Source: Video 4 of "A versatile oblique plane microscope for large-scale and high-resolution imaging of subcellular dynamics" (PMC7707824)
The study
The authors build a single-objective light-sheet microscope (oblique plane microscope), in which a tilted light-sheet is launched and the fluorescence collected through the same objective, and test it on a range of living and fixed specimens.

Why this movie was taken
It is one of the tests on live cultured cells, chosen to see whether the microscope can follow a fast subcellular process in whole-cell volumes. Human retinal pigment epithelial (ARPE) cells express the clathrin adaptor protein AP2 fused to GFP, a marker for clathrin-mediated endocytosis; no treatment is described. Single grayscale panel: brighter means more AP2-GFP. Each frame is a maximum intensity projection of a 3D stack, so signal from different heights in the cell is overlaid; the matching figure used deconvolved data. Volumes were taken every 1.34 s; the printed clock runs from 00:00 to 02:02, apparently min:s. Scale bar 20 µm according to the caption (the related still figure states 10 µm for its own bars).

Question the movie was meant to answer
How is the AP2-GFP signal distributed in the cells, and how does it change over time?

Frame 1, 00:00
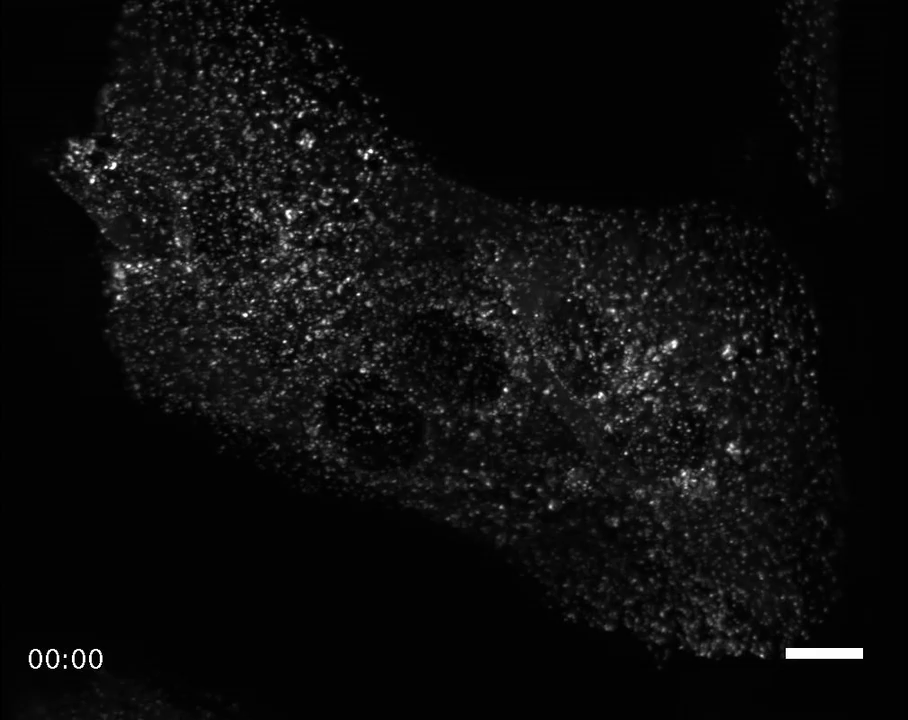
These retinal pigment epithelial cells take in receptors and their ligands through clathrin-coated pits, and AP2 is the adaptor that starts most of them. From other work, AP2 is recruited from the cytosol to PI(4,5)P2 on the inner face of the plasma membrane, where it binds cargo tails and gathers clathrin. The coat bends the membrane, dynamin cuts the vesicle free, and AP2 is released for reuse. In other cell lines a finished pit takes about 30 to 60 s (PMC2731173), while many aborted coats last under 20 s (PMC7192580). AP2-GFP puncta should therefore appear, brighten and vanish. On the printed clock a new volume arrives about every 2.5 s, not the stated 1.34 s, which is still fast enough to sample that cycle.

At the start the cells carry about two thousand separate AP2 puncta. The dim haze between them is probably unassembled cytosolic AP2. The darker ovals are nuclei: a depth stack of these same cells (the study's Video 3) shows empty spaces there with puncta above and below. That stack carries the same scale bar, labelled 10 µm, which gives plausible nuclei about 16 µm long.

The stack also shows that the protruding left edge is where the scan begins, cutting through a tall cell, and that its bright cluster lies high up. The larger cluster beside the right-hand nuclei runs from near the base up the cell's slope, so projection adds to its brightness. Only its upper end sits low enough to be a plaque, which in other cells forms on the adherent surface (PMC2731173). One time point cannot show which sites are turning over.

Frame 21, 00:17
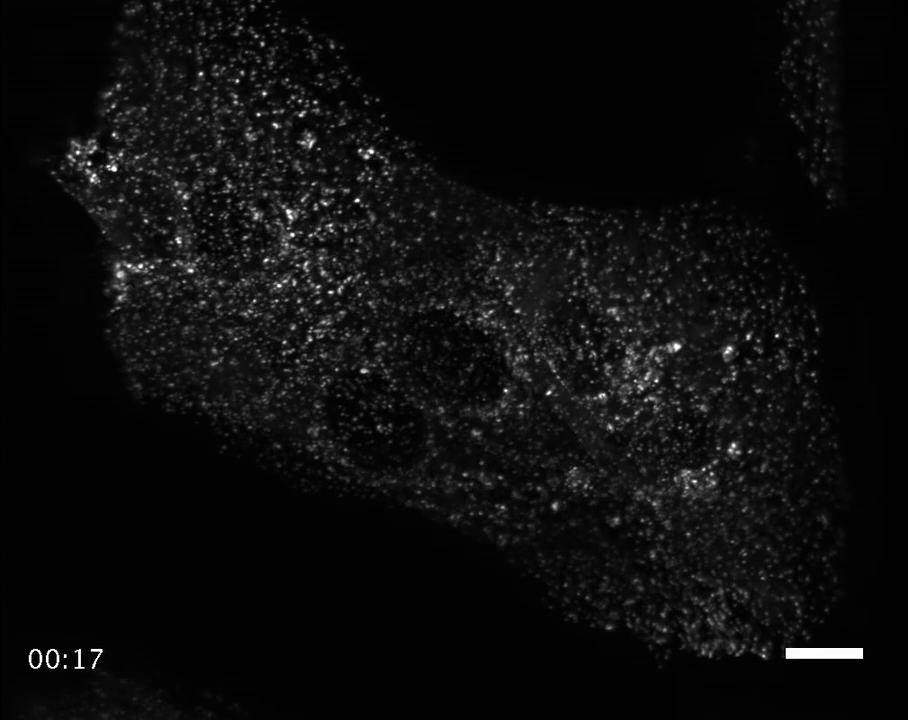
The cells keep their overall stock of endocytic sites while individual sites change, as expected if AP2 coats are assembling and coming apart locally and out of step with one another. Below the nucleus in the left part of the group, one bright AP2 punctum loses about a third of its brightness by 0:07 and nearly half by 0:17. Closer to the same nucleus, one member of a close pair of puncta gains about half over the same time, while a bright site at the upper rim of the lower central nucleus holds steady. Because nearby sites change in opposite directions, uniform bleaching cannot explain this, and a slow shared drift of the group by a fraction of a micrometre is too small to matter. The fading site may be shedding AP2 after scission or aborting; AP2 alone cannot tell which.

The large clusters beside the nuclei and at the left edge hold their positions and general shape, although some of their spots change in brightness. That argues against brief chance crowding, but 17 s is still within the lifetime of an ordinary pit, so lasting coats and folded membrane both remain possible. The free cell margins barely move, so migration does not account for the changes.

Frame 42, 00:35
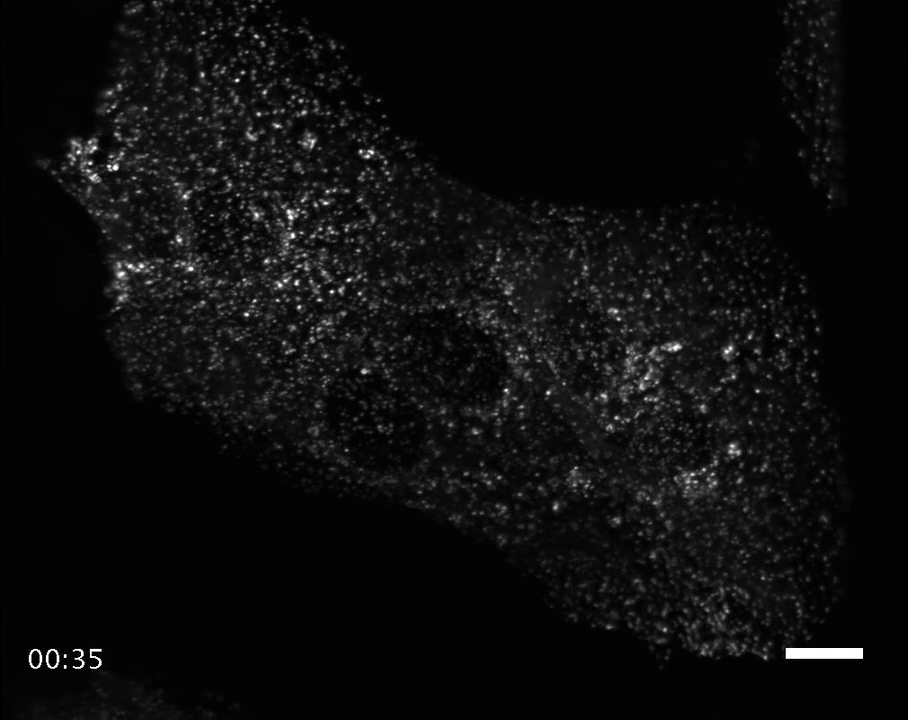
Endocytic sites keep turning over one by one, and one of them now loads AP2 a second time. Below the nucleus in the left part of the group, AP2 gathers again from about 0:27 at the spot where a punctum faded in the first seconds, and by 0:35 it is almost as bright as before. A new pit may be forming where the last one left, or a partly uncoated site may be refilling. Toward the upper right margin of the same cell, another punctum loses about 40% of its brightness between 0:17 and 0:35. AP2 puncta still cover the membrane at about the same density, so gains and losses roughly balance.

The spot at the upper end of the larger right-hand cluster dips slightly near 0:22 and recovers by 0:35, a fluctuation within a lasting site. The clusters have persisted for 35 s, which does not yet separate plaques or folds from ordinary pits. The row of bright puncta running inward from the left boundary also stays put; it may mark a border between cells.

Faint AP2 signal at the protruding left edge reaches farther out, by about 1.7 µm between 0:15 and 0:30. The whole group shifts by only about 0.25 µm, so drift does not explain it. The tip may have extended, AP2 may have gathered on thin membrane already there, or membrane may have entered the scanned volume, which begins at this edge.

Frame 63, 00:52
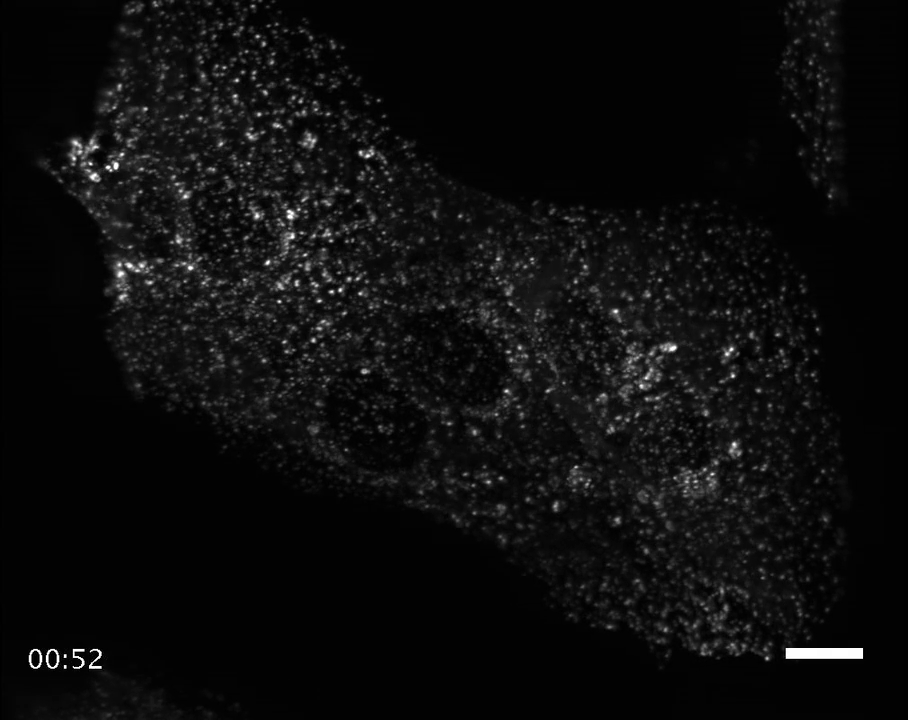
The cells' endocytic sites now look like two populations: small AP2 puncta that cycle, and brighter sites that last. The punctum that re-formed below the upper-left nucleus fades again by about 0:50, so its second round took roughly 25 s. That is short enough for an aborted coat or a quick pit. The punctum near that cell's upper right margin falls to half its starting brightness by 0:45 and then starts to recover. To the right of the nucleus, a modest site has gained AP2 slowly since about 0:30, by some 40%. Puncta density stays the same, so AP2 is probably leaving some coats as it gathers on others.

The clusters beside the right-hand nuclei and at the left edge keep their outlines at 0:52. The left-edge cluster has brightened by about a quarter since the start, while the larger right-hand cluster has lost about a tenth. AP2 may be gathering at that edge, but uneven focus or illumination could add to it. The bright site at the rim of the lower central nucleus has not changed. The depth stack places it high in the cell, probably on the upper surface, where plaques were not seen in other cell lines (PMC2731173), so a slow pit is the likelier reading; 52 s is still within a pit's range. The protruding edge gains no further ground, which weakens the idea of steady extension.

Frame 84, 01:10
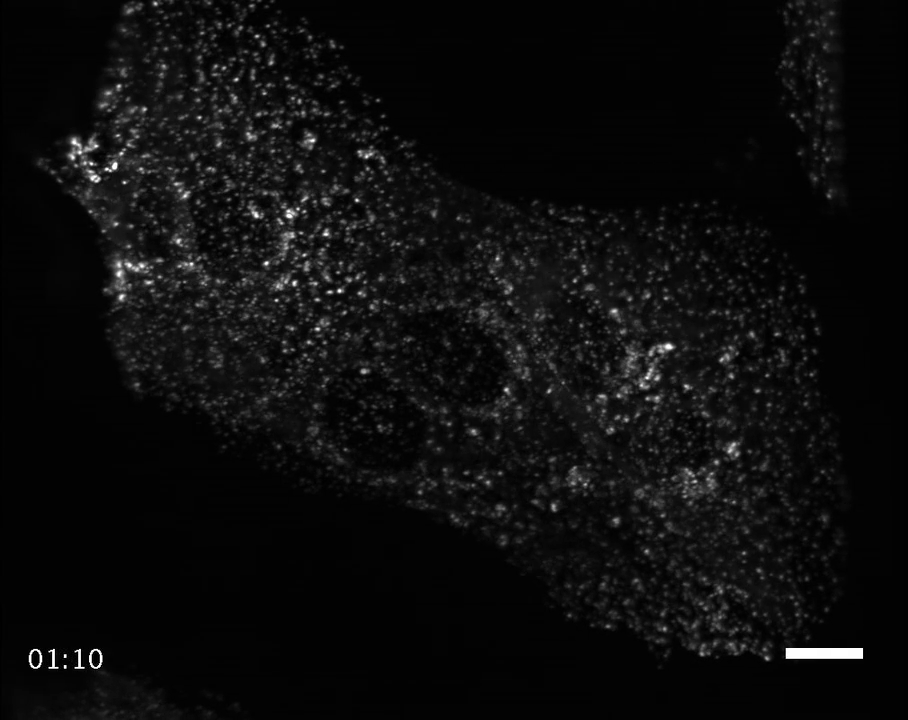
An AP2 site on the adherent side of the right-hand cell now comes apart and rearranges. Just beyond the larger right-hand cluster, a bright two-lobed site that had held steady breaks up from about 0:55. One lobe spreads into an arc a little over a micrometre across, and the other loses about half its AP2 by 1:10. The depth stack puts this site near the base, so a plaque splitting into smaller coats, or neighbouring pits finishing together, would both fit. Bleaching or loss of focus would not reshape one site and spare those around it.

Elsewhere coats keep exchanging AP2 one by one. In the upper-left cell, of the close pair of puncta below and beyond the nucleus, the outer one gains AP2 while the inner one holds. The punctum near that cell's upper right margin, which had halved, regains most of its brightness by 1:10, so this place too is reused.

The clusters beside the right-hand nuclei keep nearly the same total signal while their spots change: one spot at the upper edge of the lower cluster grows again after fading. The spot at the upper end of the larger cluster stays bright. The site at the rim of the lower central nucleus also persists to 1:10, past the time most pits need, which favours a slow or stalled coat or repeated pits there. The free cell margins barely move.

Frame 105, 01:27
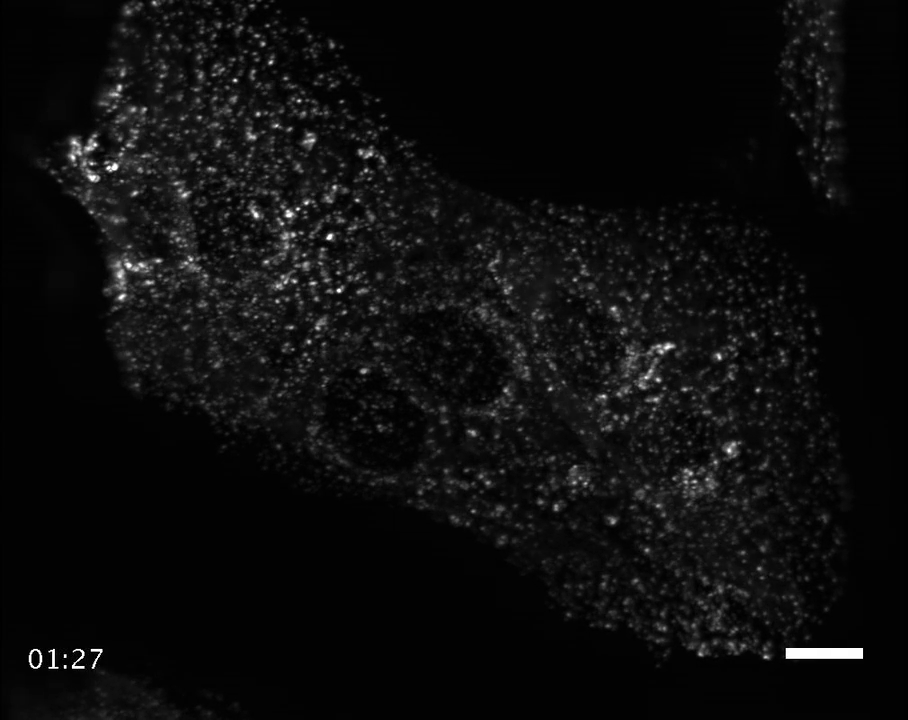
The cells' AP2 coats turn over close together but independently, and this interval catches gains and a loss within a few micrometres. In the upper-left cell, the site just right of the nucleus gains about another third and becomes one of the brightest by 1:27. It has been loading since about 0:30, so it has taken nearly a minute. That is slow for a single pit, and pits merging, repeated pits or overlap in projection could look similar. Of the pair of puncta below and beyond that nucleus, the member nearer the nucleus loses about a third of its brightness while its partner still gains. That coat is probably losing AP2; bleaching would not spare its neighbour.

Beside the larger right-hand cluster, the arc left by the broken site draws together from about 1:12 into one compact punctum, which brightens through 1:27. The AP2 may have condensed into a single rounder coat, or a new pit may have formed beside the remnants.

The spot at the upper end of the larger right-hand cluster stays bright, and the patch itself and the left-edge cluster persist. The site at the rim of the lower central nucleus has now held nearly constant for 87 s, longer than the average pit of about a minute in other cells (PMC2731173). It is probably a slow or stalled coat, or a place where pits replace one another faster than the movie resolves.

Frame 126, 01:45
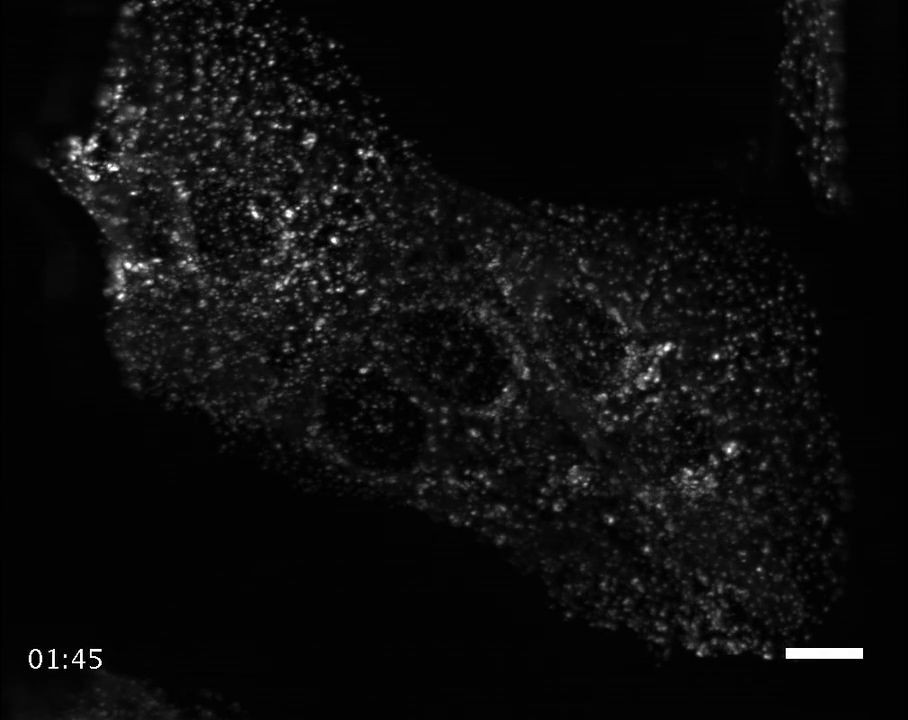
One AP2 coat now moves as a unit. The site that loaded to the right of the upper-left nucleus keeps its brightness to 1:45 while it shifts by about 0.7 µm away from the nucleus, mostly between 1:25 and 1:40. Its old position loses most of its signal as the new one gains the same amount, and neighbouring puncta stay where they were, so the cell itself has not moved. The steady total favours a single coat carried along with its membrane, or sliding in it. AP2 fading from one pit and gathering on another would have to match closely to give the same result. The outer punctum of the pair below that nucleus, which had been gaining, now loses almost a fifth of its brightness, probably as its coat sheds AP2.

The compact punctum that formed beside the larger right-hand cluster stays bright, so it is not a brief flicker. The left-edge cluster keeps its form and goes on brightening slowly. The upper end of the larger right-hand cluster still carries strong AP2. These sites and the one at the rim of the lower central nucleus are present at 1:45, beyond the lifetime of most pits. Near the base, plaques would explain this well; for sites high in the cell, folded membrane, stalled coats or pits replaced at the same place are likelier.

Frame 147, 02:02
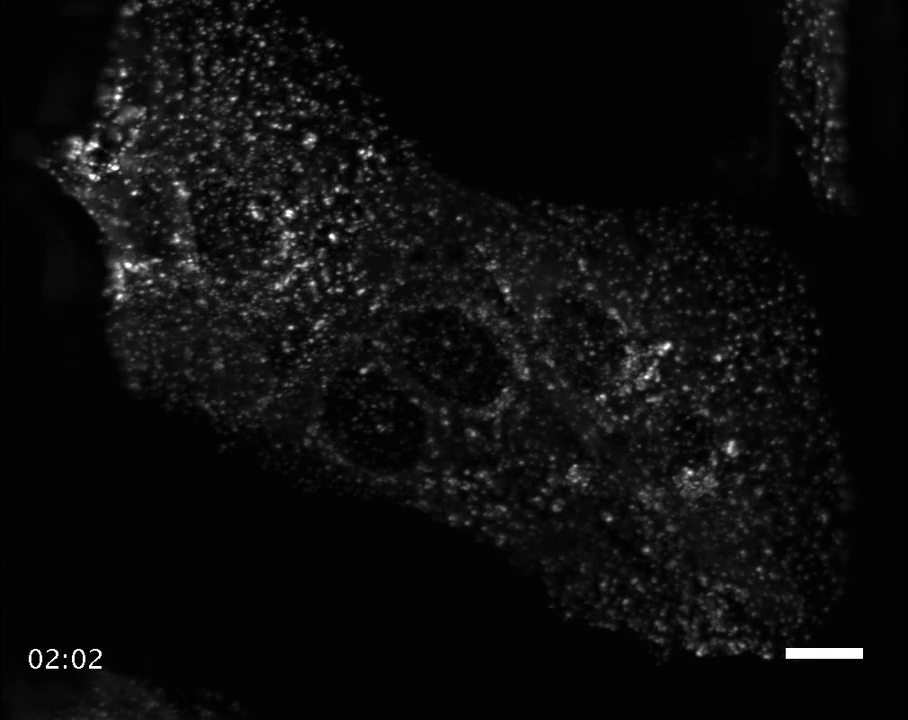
The cells end the two minutes with about as many endocytic sites as they started with, once the film's gradual loss of sharpness is allowed for, and AP2 coats still change one by one. Two bright sites seem to lie side by side near the upper-left nucleus, but at the start of the film the depth stack placed one high over the nucleus and the other near the base. The upper one loses about a tenth of its brightness by 2:02 and the lower one stays strong, so each probably follows its own course on a different membrane. The outer punctum of the pair below that nucleus dims further, and its coat is probably still shedding AP2.

The site to the right of the upper-left nucleus stays among the brightest and drifts about half a micrometre back toward where it came from. Such back-and-forth movement without loss of AP2 suggests a coat on mobile membrane rather than a vesicle leaving.

The left-edge and right-hand clusters have lasted the full movie, and so has the site at the rim of the lower central nucleus, with its brightness nearly unchanged. That outlasts an average pit about twofold. Plaques could account for the sites near the base; stalled coats, folded membrane or repeated pits are likelier higher up. With AP2 alone, completed uptake cannot be told from aborted coats.

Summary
From other work, AP2 moves from the cytosol to PI(4,5)P2 on the plasma membrane, gathers cargo and clathrin, and leaves when a pit is internalised or aborted. Here, at 00:00, the cells already carry about two thousand AP2 puncta. At matched sharpness they keep this number to 02:02; the film slowly loses sharpness, so small puncta look fewer. Within that pattern, sites change individually. A punctum below the upper-left nucleus fades in the first seconds, returns from 00:27 to 00:37 and fades again by 00:50. A two-lobed site near the base of the right-hand cell breaks up from 00:55, and a compact punctum forms beside it from about 01:12. A site right of the upper-left nucleus loads AP2 over nearly a minute to 01:27, then shifts about 0.7 µm by 01:45 without dimming. These changes fit asynchronous loading, loss and movement of AP2 coats. The clusters, and a site at the rim of the lower central nucleus, last the whole movie. The free margins barely move. The left boundary is where the scan begins, and AP2 signal reaches about 1.7 µm farther along it between 00:15 and 00:30.

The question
AP2-GFP is spread as puncta over the cells' upper and lower surfaces, with a few bright clusters and a dim haze that nuclei exclude (00:00). Over two minutes this arrangement is stable while single puncta brighten or fade out of step (00:17 to 01:27), and clusters persist but change internally (00:00, 00:35, 02:02). Turnover is gradual: the fine pattern still correlates at about 0.7 after 30 s and about 0.4 after two minutes, although noise and lost detail lower these values. The movie answers distribution clearly and change over time partly. Displayed brightness is nearly constant overall, so it cannot report bleaching or total AP2. Lifetimes need tracking of the 3D data, because projection overlays upper and lower membrane. It cannot separate completed uptake from abortion.

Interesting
1. The lasting sites lie at different heights in a depth stack of the same cells (the study's Video 3). The upper end of the larger right-hand cluster is near the base, where plaques form in other cell lines (PMC2731173). The left-edge cluster and the site by the lower central nucleus lie high, where plaques are not expected, and the larger right-hand cluster is puncta stacked through much of the cell's height. Persistence is well supported; its cause is not. Tracking in depth with clathrin, dynamin and membrane markers, then electron microscopy, would separate plaques, folds, stalled coats and repeated pits.

2. The two-lobed site that breaks into an arc and is followed by a compact punctum (00:55 to 01:27) could be a plaque giving way to a rounder coat. I am confident of the shape change, unsure of the cause; new pits beside the remnants would look alike. Super-resolution with clathrin and actin markers would test this.

3. The left-edge cluster brightens by about half over the movie and the upper-left cell's margin beside it grows hazy, while the centre of the group dims by about a quarter. AP2 may be gathering on a ruffling edge. Uneven focus or illumination, or display scaling, could contribute, since haze outside the cell rises there too. The rims around the central nuclei look clearer only because the nuclear areas dim more than the rims do. Raw-volume intensities with membrane and actin markers would help.

